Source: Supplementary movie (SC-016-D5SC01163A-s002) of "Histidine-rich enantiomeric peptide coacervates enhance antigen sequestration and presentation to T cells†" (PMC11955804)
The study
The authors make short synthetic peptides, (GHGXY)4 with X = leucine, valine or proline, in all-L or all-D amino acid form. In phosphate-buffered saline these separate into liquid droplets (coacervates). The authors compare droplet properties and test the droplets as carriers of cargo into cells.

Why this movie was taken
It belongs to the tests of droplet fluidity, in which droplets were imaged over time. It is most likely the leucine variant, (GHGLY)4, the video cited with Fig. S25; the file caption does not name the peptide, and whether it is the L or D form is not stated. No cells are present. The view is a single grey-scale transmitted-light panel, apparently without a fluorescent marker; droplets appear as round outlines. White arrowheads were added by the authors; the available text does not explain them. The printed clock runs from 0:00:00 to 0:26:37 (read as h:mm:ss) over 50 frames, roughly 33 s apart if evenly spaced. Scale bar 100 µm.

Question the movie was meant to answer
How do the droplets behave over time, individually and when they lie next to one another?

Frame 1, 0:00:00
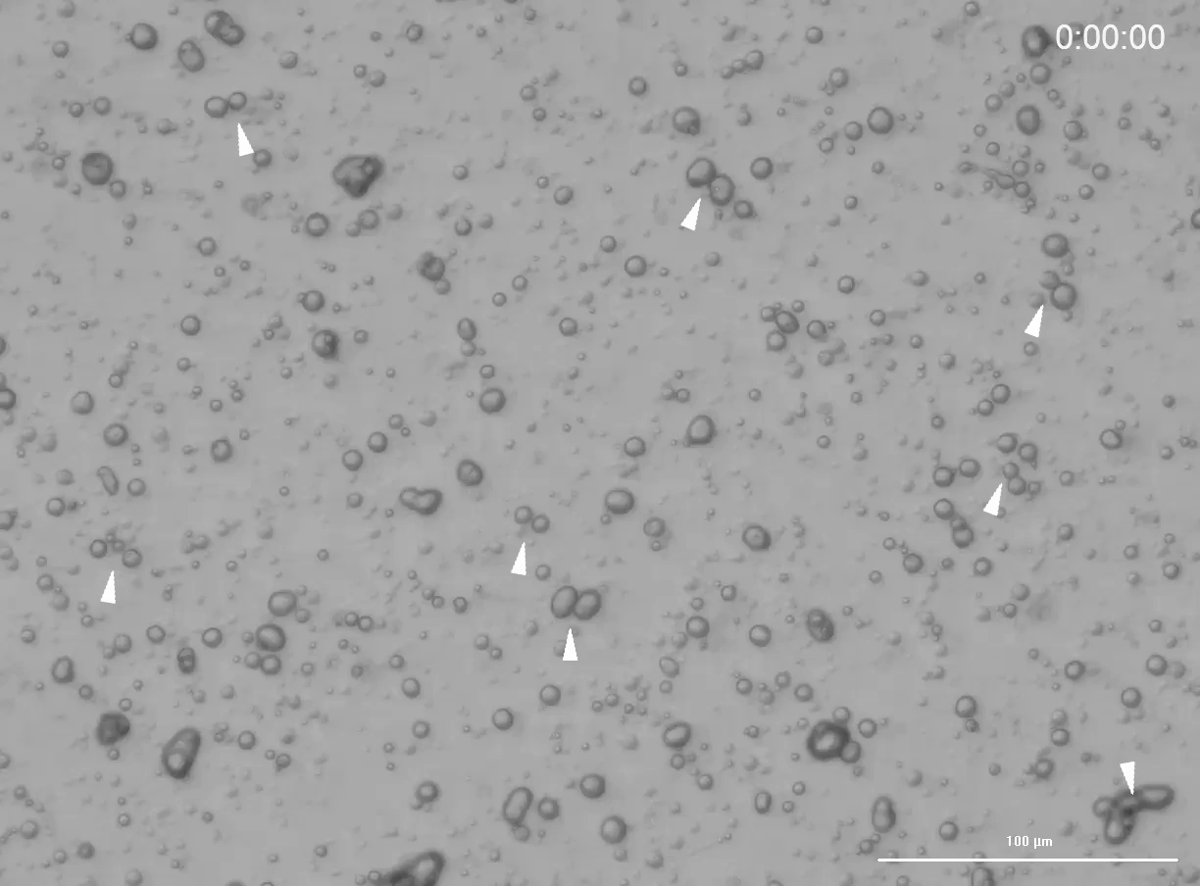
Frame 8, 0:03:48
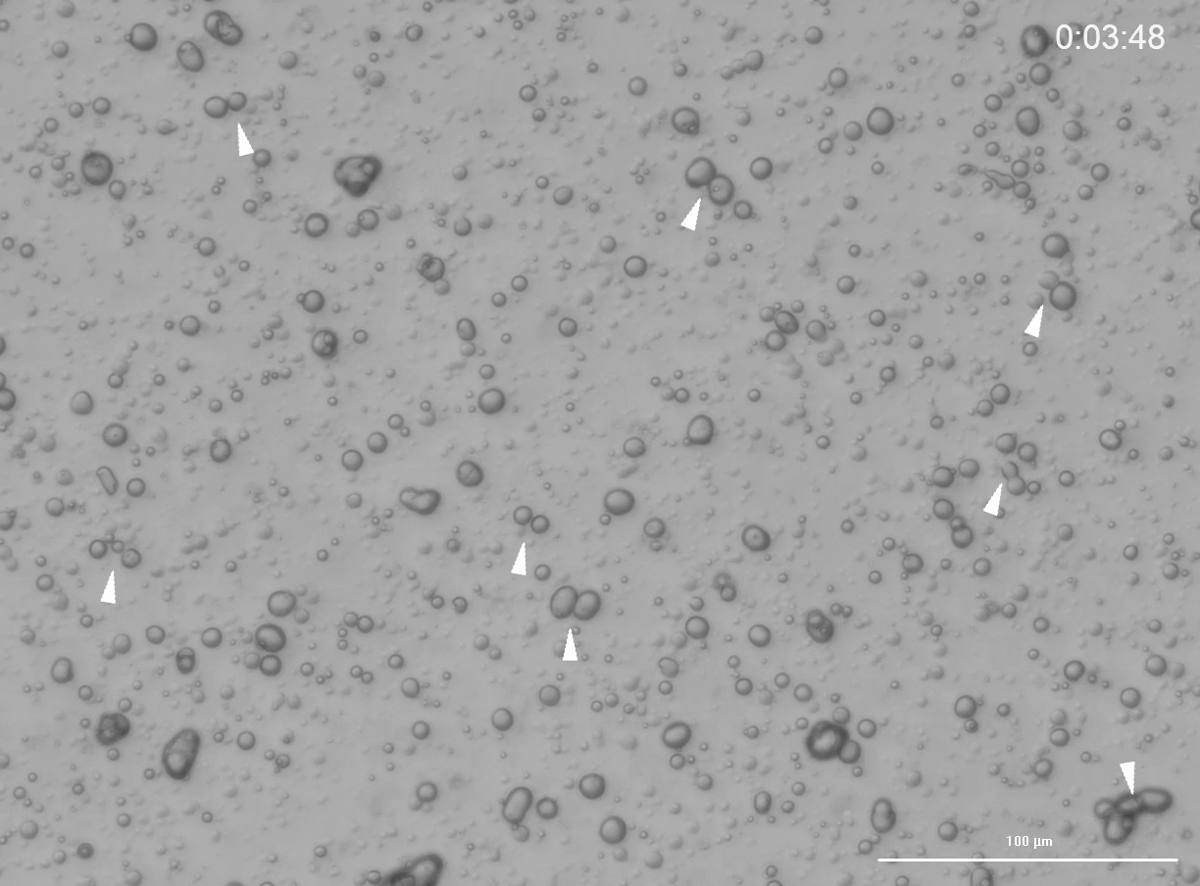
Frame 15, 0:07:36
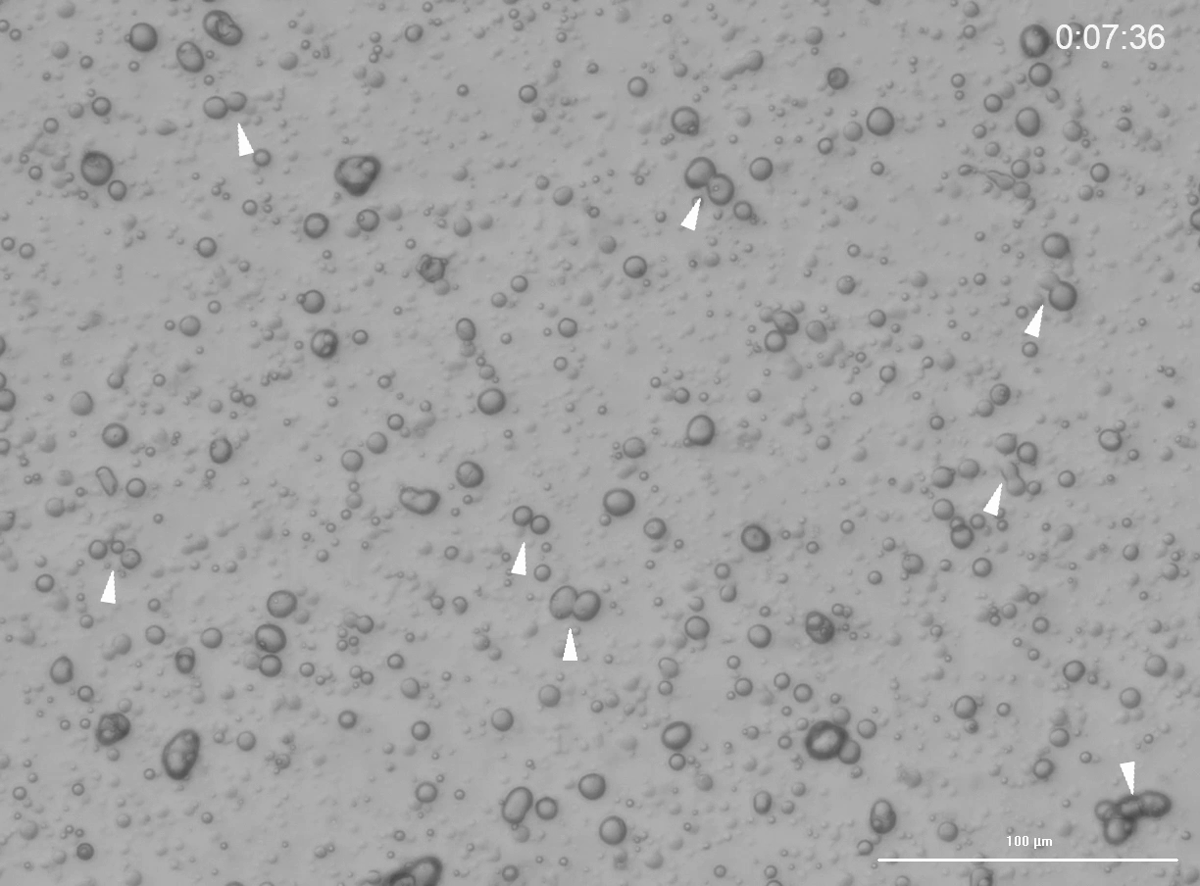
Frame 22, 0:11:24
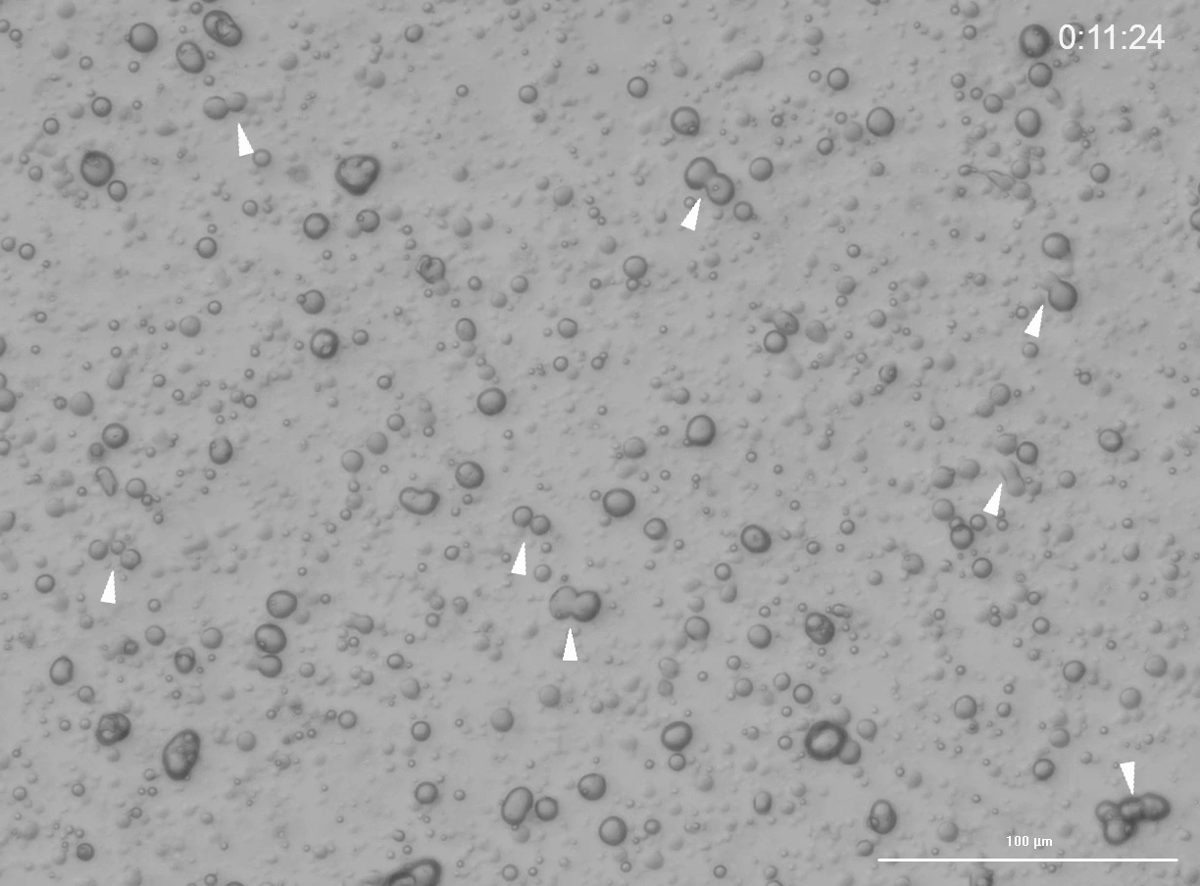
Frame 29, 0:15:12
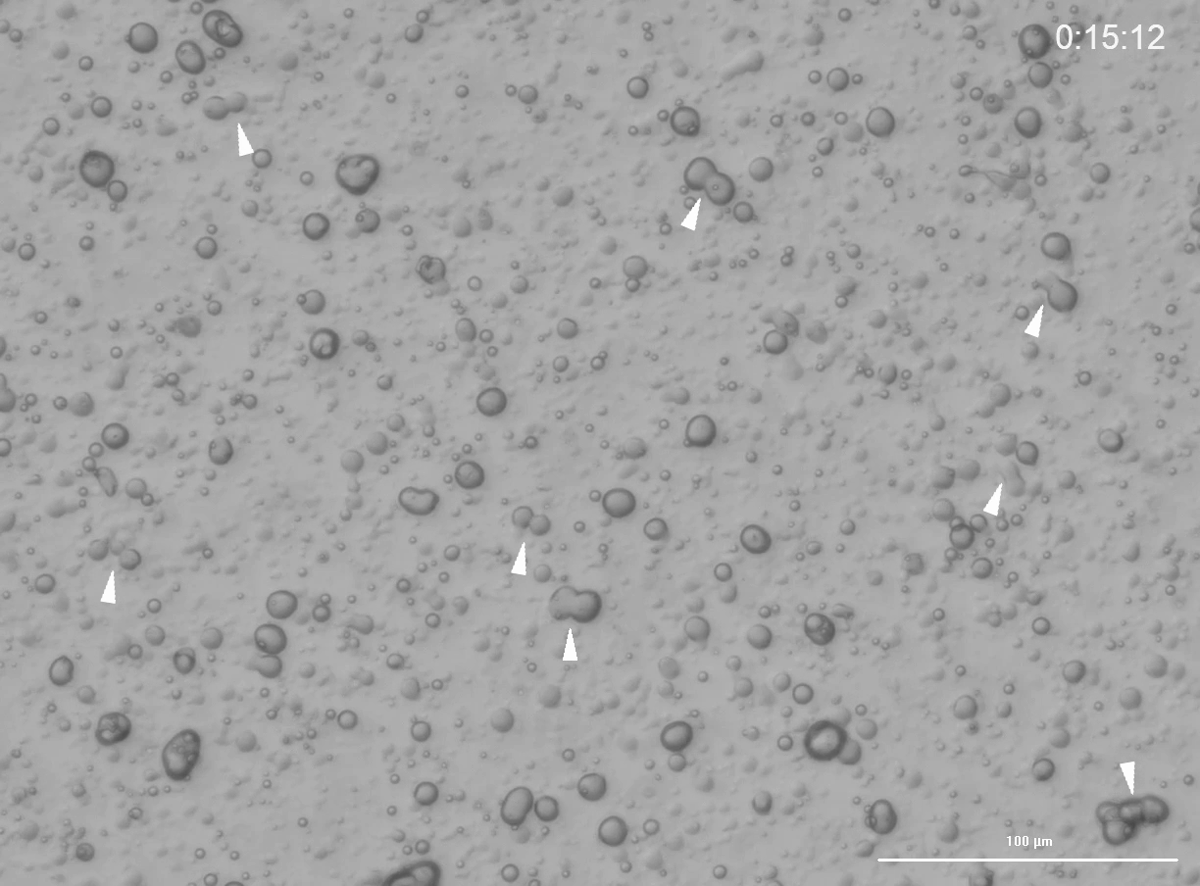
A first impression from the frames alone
Each droplet seems to wait as a crisp sphere and then wet the floor, as if spreading were delayed like fusion. Seen: neighbours fade at different times. The row of three is crisp at 0:00, pale by about 11:24 and barely visible by 22:49. Of two similar droplets at lower left, one is a pale disc by about 8:41, while the other stays ringed until about 15:12 and is pale by about 17:55. A newcomer at 19:33 stays crisp to the end beside pale older droplets. Inference: spreading may start at an individual moment for each droplet, set by drainage or rupture of a buffer film beneath it. The same barrier would then gate droplet-floor and droplet-droplet contact. Size alone does not explain the different onsets. Gradual, size-dependent spreading from the moment of landing remains possible, as does slow mass loss.

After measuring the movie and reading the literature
Droplets stick and widen before turning pale
Peptide droplets that settle on the chamber floor keep a dark rim for several minutes and then turn pale, but in 24 of 25 larger droplets the outline had begun to widen before the lasting fade, so slow flattening explains the wait better than a separate trigger in each droplet, although no droplet height was measured.

Contact angle, height and the gap beneath a droplet cannot be seen in this movie, so any statement about wetting is inferred. The asynchrony is real. Neighbours turn pale at different times, and a droplet arriving at 19:33 remains ringed beside older pale discs. Drift is small, sharpness is steady after frame 1, and sharp newcomers exclude a focus change.

Does each droplet wait for its own trigger? Many land during the movie, so each can be given its own clock. Three landing cohorts have similar histories: rim contrast is level for roughly 5-7 min, then declines. In 64 droplets followed to 55% contrast, a lag followed by a ramp beats a straight decline in 94% and a single step in all. The lag is therefore genuine, but the fall is gradual, typically at most 12% of plateau in one interval. Larger droplets fade later (rho 0.59, 69 landings), so unknown landing times and sizes explain part of the asynchrony. Size explains only 21% of the variance in log fade time.

Two measurements suggest the quiet period is not a droplet riding on buffer. Most droplets are stuck as soon as they can be followed, moving about 0.1 um per 33 s; 59 of 69 first-seen droplets are still in place in the next frame, while a minority may move. And 36 of 37 larger droplets widen early. Sustained widening precedes the lasting fade in 24 of 25, beginning at a median of 1.75 min. Median radius at the fade is 1.17 times the start, which for a constant-volume cap means a side near vertical (inferred).

The case is not closed. If widening alone set the fade, faster wideners should fade sooner; the trend is in that direction but not significant (rho -0.34, p 0.10, n=25). Relative widening at fade is no more constant than fade time. When transient dips count as fades, widening comes first in only 21 of 27. Growth in volume could also widen outlines, and smaller droplets could not be measured.

Slow flattening from landing remains the best account (about 65%); an individual film barrier spanning the whole lag is less likely (about 12%). A shared barrier for fusion was not tested. The paper discusses arrested fusion, not floor wetting, though a neighbour pales in Fig. S25B. Gradual wetting of glass by condensates is known from Laf1 (PMC10586374) and ELF3 (PMC11480758). What is new is a landing-dated description in one peptide and one movie.

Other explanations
1. Individual film drainage or rupture gates the full lag (first reader), about 12%. For: real plateau; large unexplained droplet-to-droplet scatter; weak link between growth rate and fade time. Against: droplets immobile from landing, whereas a lubricated droplet of this size should wander about 1 um per 33 s (inferred); widening precedes lasting fade in 24 of 25; gradual ramp. Drainage may also scale with size, so the size trend does not exclude it. Needs interference reflection microscopy.
2. Volume gain (mass uptake) plus falling index or density, about 15%. For: near-linear growth in 36 of 37, weakly tied to fade. Against: pale flat discs bridging to neighbours look spread. Needs height imaging.
3. Mass loss or dissolution, about 4%. Against: outlines widen rather than shrink in larger droplets; not tested in the smallest.
4. Ageing of floor or bath sets the timing, about 3%. Cohort test rho -0.14, p 0.24, but -0.53 and -0.52 in censored subsets.
5. Focus, display or compression, about 1%.

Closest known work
PMC10586374 (opened, selected passages), nearest: condensates wet common surfaces; Laf1-AK-Laf1 on bare glass is at about 30 degrees about 10 min after deposition and goes on to complete wetting; PEGDA gel prevents it. Same: progressive flattening over minutes. Differs: another protein, side-view angles, no landing-dated population.
PMC11480758 (opened, selected passages): ELF3 condensates gradually wet glass (31 degrees), with rewetting speed set by viscosity and surface tension. Differs: AFM-made dry spots.
Not opened, abstract only: PMC9718839 (Tanner-type spreading in near-critical mixtures); PMC11919390 (Ddx4N contact angles); PMC6884462 (squid-beak peptides).
Left as new: landing-dated fade and widening curves for one histidine-rich peptide in one movie.

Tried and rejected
Half-depth radius failed on small droplets, and the steepest-edge radius also drifts inward in some of them, so radius claims use R0 at least 6.3 px. The 60% fade threshold in a check was heavily censored and showed no size trend (rho 0.07). A first 'growth precedes fade' count of 27 of 29 was dropped because some growth onsets fell on the landing frame itself; requiring sustained growth gave 21 of 27, and also requiring a lasting fade gave 24 of 25. Ring contrast often dips at about 3 min and recovers; this is unexplained. Mobility: the track gate could favour still droplets, so it was rechecked ungated: 98.8% of 2371 crisp detections have a partner within 1.5 px in the next frame (random 0.3%), but only 59 of 69 first-seen ones (85.5%), and the first-interval step has a 90th percentile of 2.7 px, so a minority may move just after arrival. Scaling age by radius narrowed spread only from CV 0.30 to 0.24: no one-curve collapse. A check was a syntax error; checks returned no paper. The film-drainage search found no coacervate-on-floor match.

